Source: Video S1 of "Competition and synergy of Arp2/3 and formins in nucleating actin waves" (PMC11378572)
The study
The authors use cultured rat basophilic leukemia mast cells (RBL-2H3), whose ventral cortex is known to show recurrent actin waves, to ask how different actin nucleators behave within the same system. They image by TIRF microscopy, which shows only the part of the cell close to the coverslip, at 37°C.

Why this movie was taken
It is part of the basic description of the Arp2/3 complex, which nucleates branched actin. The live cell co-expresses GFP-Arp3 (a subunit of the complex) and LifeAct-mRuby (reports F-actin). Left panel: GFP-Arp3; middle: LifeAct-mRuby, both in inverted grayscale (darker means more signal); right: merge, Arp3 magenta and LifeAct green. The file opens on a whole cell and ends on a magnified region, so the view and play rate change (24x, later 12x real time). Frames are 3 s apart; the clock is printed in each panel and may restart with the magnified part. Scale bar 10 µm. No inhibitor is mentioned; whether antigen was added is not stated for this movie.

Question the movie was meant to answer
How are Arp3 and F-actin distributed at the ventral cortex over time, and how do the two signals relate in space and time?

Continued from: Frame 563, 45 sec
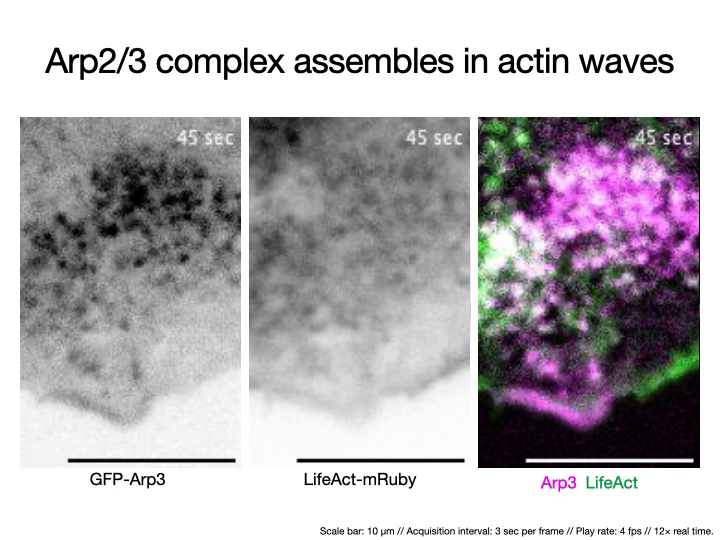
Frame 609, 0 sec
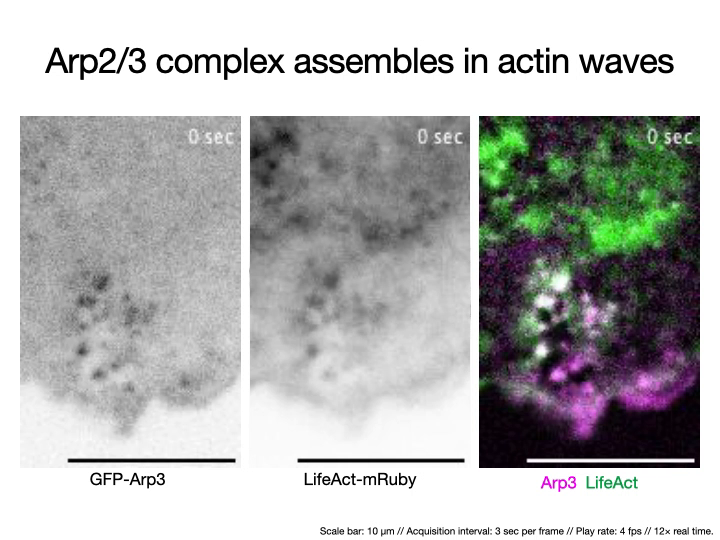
The mast cell's wave leaves its actin where branching occurred, but F-actin does not build in the simple order in which the front arrived. By 48–51 s the innermost-left edge of the Arp3 patch looks actin-dominated while cortex behind it still holds many Arp3-rich puncta. That edge already held F-actin before the front came and gains only a modest Arp3 signal, so much of its actin is probably inherited from the preceding wave. In the central inner cortex, where less was left over, F-actin starts with Arp3 and goes on rising for 6–9 s or more as Arp3 declines.

By 57–60 s F-actin fills much of the inner and left cortex that Arp3 occupied at 45 s, and the upper-left pocket that Arp3 avoided stays relatively actin-poor. This supports branching sites setting where the network builds. The origin has largely cleared, roughly 25 s after ignition.

The clock then restarts with the same opening pattern, a further replay rather than a new cycle.

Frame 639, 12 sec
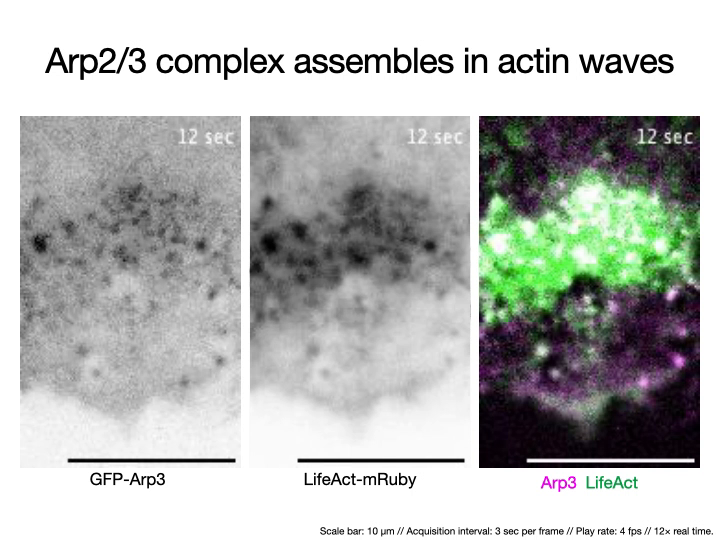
The replayed wave follows the same course, so this is not a new cycle, but it shows that the wave gains strength as it leaves its starting region. The Arp3 puncta near the margin at 0 s carry only modest F-actin, and most weaken by 6-9 s without a dense network forming around them. Further inward, F-actin fills the cortex between puncta from 6 s and is much denser by 12 s. The number of branching sites alone probably does not set how much network builds. Leftover filaments from the older wave, or stronger upstream activation inward, could both raise the yield.

The notch behind the band dims in both Arp3 and LifeAct. It may therefore partly reflect membrane lifting out of the TIRF field, not just actin clearance.

As diffuse Arp3 fades along the right margin, a few LifeAct-poor puncta remain through 12 s. These could be endocytic sites, which recruit Arp2/3 in other cells, but no endocytic marker is present to test this.

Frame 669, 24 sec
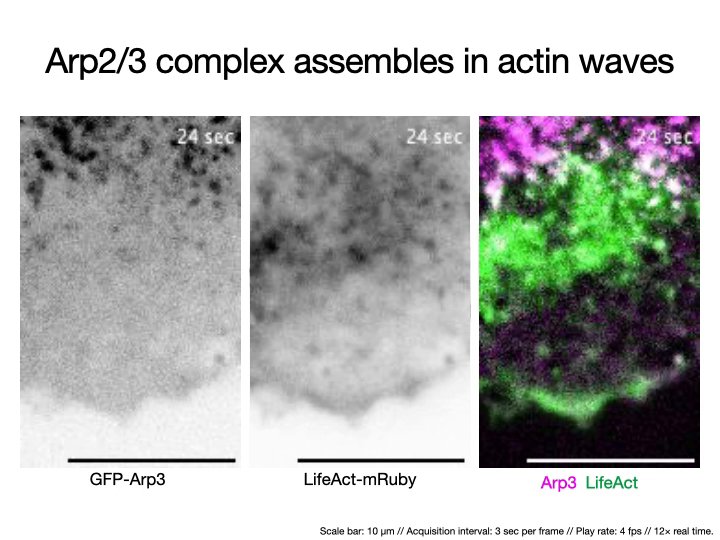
The wave's branching zone stands ahead of its dense actin network as before, since this is again the replay, but it is also breaking up along its length as it meets the opposing front seen in the whole-cell view. At 15–18 s Arp3 puncta form a nearly continuous arc around the central bulge of F-actin. By 24 s they are strongest in inner cortex to the left and right, and sparser at the centre, which the front reached first. The centre has probably begun terminating branching while the flanks are still recruiting.

On the left, the wave skirts a small pocket poor in both signals. If this is the pocket the next wave avoids, inhibitors left by earlier branching there explain it less well than I suggested; weak activators or poor membrane contact could also do so.

The notch regains some Arp3 background, consistent with membrane returning to the TIRF field, although LifeAct there changes little. Along the right margin most puncta fade; the one that clearly persists now overlaps LifeAct more, which fits a transient actin-assembling site, endocytic or otherwise, better than a stable pool.

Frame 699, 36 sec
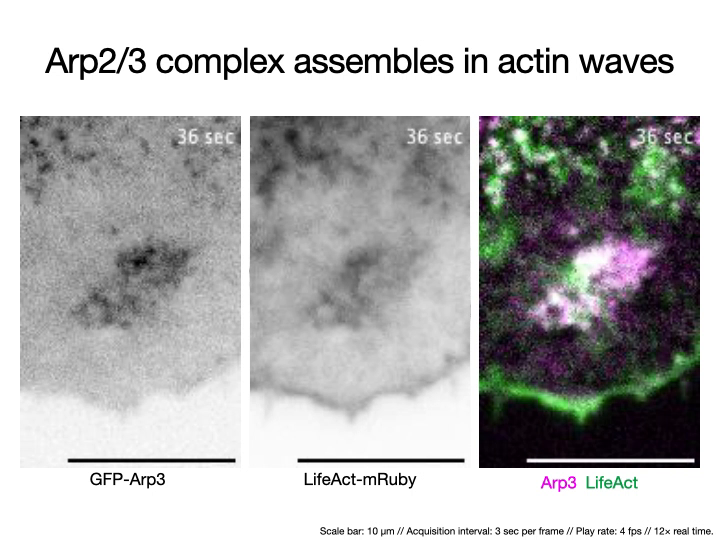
The mast cell's cortex re-ignites as before, since this is still the replay, but leftover actin alone does not decide where. By 30 s the ageing F-actin network has broken into remnants, with a large one on the left flank and a smaller one near the centre. At 33 s the upper ignition cluster appears at or beside the smaller remnant, while the larger one fades without recruiting Arp3. Mother filaments may help, but recovered upstream activation is probably also needed.

From 33 to 36 s the two clusters spread mainly in opposite directions. The upper extends rightward with Arp3 ahead of LifeAct, whereas the lower extends less far to the left, with both signals overlapping around a small clearing about 1 µm across. Arp3's lead therefore varies even within one starting wave.

The Arp3-poor margin narrows into a continuous LifeAct-rich rim with fine spikes beyond it. These could be bundled filopodia or retraction fibres, so bundling or compaction is plausible there.

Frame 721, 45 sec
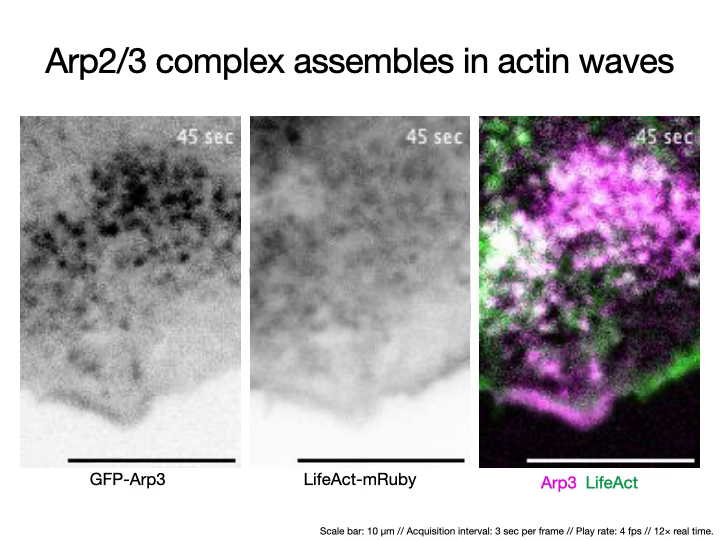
The mast cell's cortex turns two ignition clusters into one spreading wave, and this replay shows F-actin catching up at very different rates along it. By 39 s the hazy Arp3 has resolved into dense puncta, and the lower cluster's leftward spread, where both signals overlapped at 36 s, now has an Arp3-rich, LifeAct-poor front of its own. On the left flank F-actin matches Arp3 by 42–45 s, whereas the inner right cortex is still mostly Arp3.

The fast-filling flank includes the site of the large actin remnant. I said that remnant faded without recruiting Arp3; Arp3 does arrive there by 42 s, once the front reaches it. Old filaments therefore do not ignite a wave alone but may speed filament build-up, although some of the LifeAct signal could be leftover actin.

At the margin, Arp3 replaces the LifeAct rim between 39 and 45 s as the flanks of the point fill out into a broad edge. Branched growth probably dilutes or dismantles bundled actin there; the neighbouring Arp3-poor margin keeps its rim.

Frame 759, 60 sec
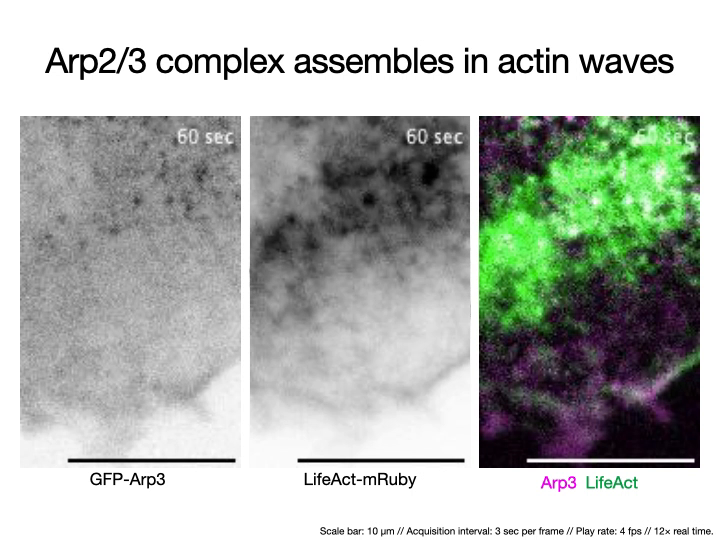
The wave stops branching across most of this cortex almost together, while its F-actin keeps building. This is still the replay. Arp3 weakens on both the left flank and the inner right cortex from 48 s and is sparse in both by 57-60 s, although F-actin rose earlier on the left. By 60 s LifeAct is dense in both, so leftover filaments may speed build-up but probably do not set its final level.

The few Arp3 puncta that last longest on the inner right coincide with the densest F-actin foci at 60 s, so prolonged branching probably raises local yield. Toward the margin, puncta visible at 45-48 s leave little network. This second wave thus also strengthens away from its origin.

At the margin, the protrusion's tip extends until about 57 s, then a flank withdraws, leaving a point. The neighbouring rim does not stay Arp3-poor: from 54 s Arp3 appears at its near end and the edge there pushes out more than 1 µm as a second small point. Branching has therefore probably spread sideways along the margin; simple compaction of a retracting edge would not carry it outward.

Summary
The mast cell's ventral cortex behaves as an excitable layer. Arp2/3 is recruited to many small sites, F-actin builds around them, recruitment stops, the filaments are cleared, and the cortex can fire again. In the whole-cell view (0–120 s), Arp3 fronts move at about 0.6 µm/s, leaving F-actin-rich cortex behind. Sites return about every 39 s (middle half 33–42 s). Fronts that meet head-on, at 21–24 s across central cortex and at about 57–60 s and 87–90 s on the right, merge and stop rather than crossing, as expected if swept cortex is refractory; annihilation is known for these waves (PMC5762918).

The magnified clip shows the lower cortex during 0–60 s of that same period. The first wave spreads inward from near the edge and meets the opposing front just beyond the clip at about 21 s. The second ignites in the interior at 33 s and spreads inward and outward; by 60 s it is F-actin-rich with few Arp3 puncta. Individual puncta stay in place, so the wave probably advances by local recruitment and release. Delayed inhibition probably ends each burst, but no inhibitor or upstream activator was imaged.

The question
The movie answers this clearly for distribution and partly for timing. Arp3 forms puncta within moving patches, while F-actin is broader, filling the cortex between puncta and lining Arp3-poor edges. At most sites F-actin starts to rise with Arp3 or within about 3 s, then keeps building as Arp3 falls, so its overall course trails by about 3–9 s and its peak can come 15 s later. The separation is therefore mainly one of duration; any lead at the start is near the 3 s sampling limit. Other RBL cells gave an Arp3 lead of about 2 s (PMC10985548). At the second wave's origin both peak and decline together. Correlation shows that Arp2/3 joins the waves, not that it is required. In a companion movie CK-666 removes the Arp3 waves while Cdc42 waves continue with larger swings, and in published work N-WASP and actin waves also persist (PMC10985548). In another, the formin FMNL1 precedes Arp3 by about 4 s. The replays are not independent evidence, and this is one cell.

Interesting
1. The cell edge broadens and advances about 1 µm at 42–51 s, rich in Arp3 while its LifeAct rim fades; a second point follows beside it from 54 s. An outward limb of the wave may convert a bundled edge into a branched one. I am moderately confident of the link, less of the cause. Imaging many edges with a membrane marker, with and without CK-666, would test it.

2. F-actin gained per unit of Arp3 is not constant. In the second wave it rises from the margin inward; in the first it is lower again in the innermost cortex, where two fronts converge. Leftover filaments, earlier formin activity or competition for actin could matter; the cause is a guess. Co-imaging a formin with Arp3 and LifeAct at faster sampling would help.

3. Ignition does not simply follow actin clearance: one cluster starts beside remnant actin, another in cleared cortex, while a cleared pocket is skipped. Upstream signals probably set excitability, though poor membrane contact is possible at the pocket. I have low to moderate confidence. Co-imaging active Cdc42, N-WASP or phosphoinositides with a membrane marker would distinguish these.

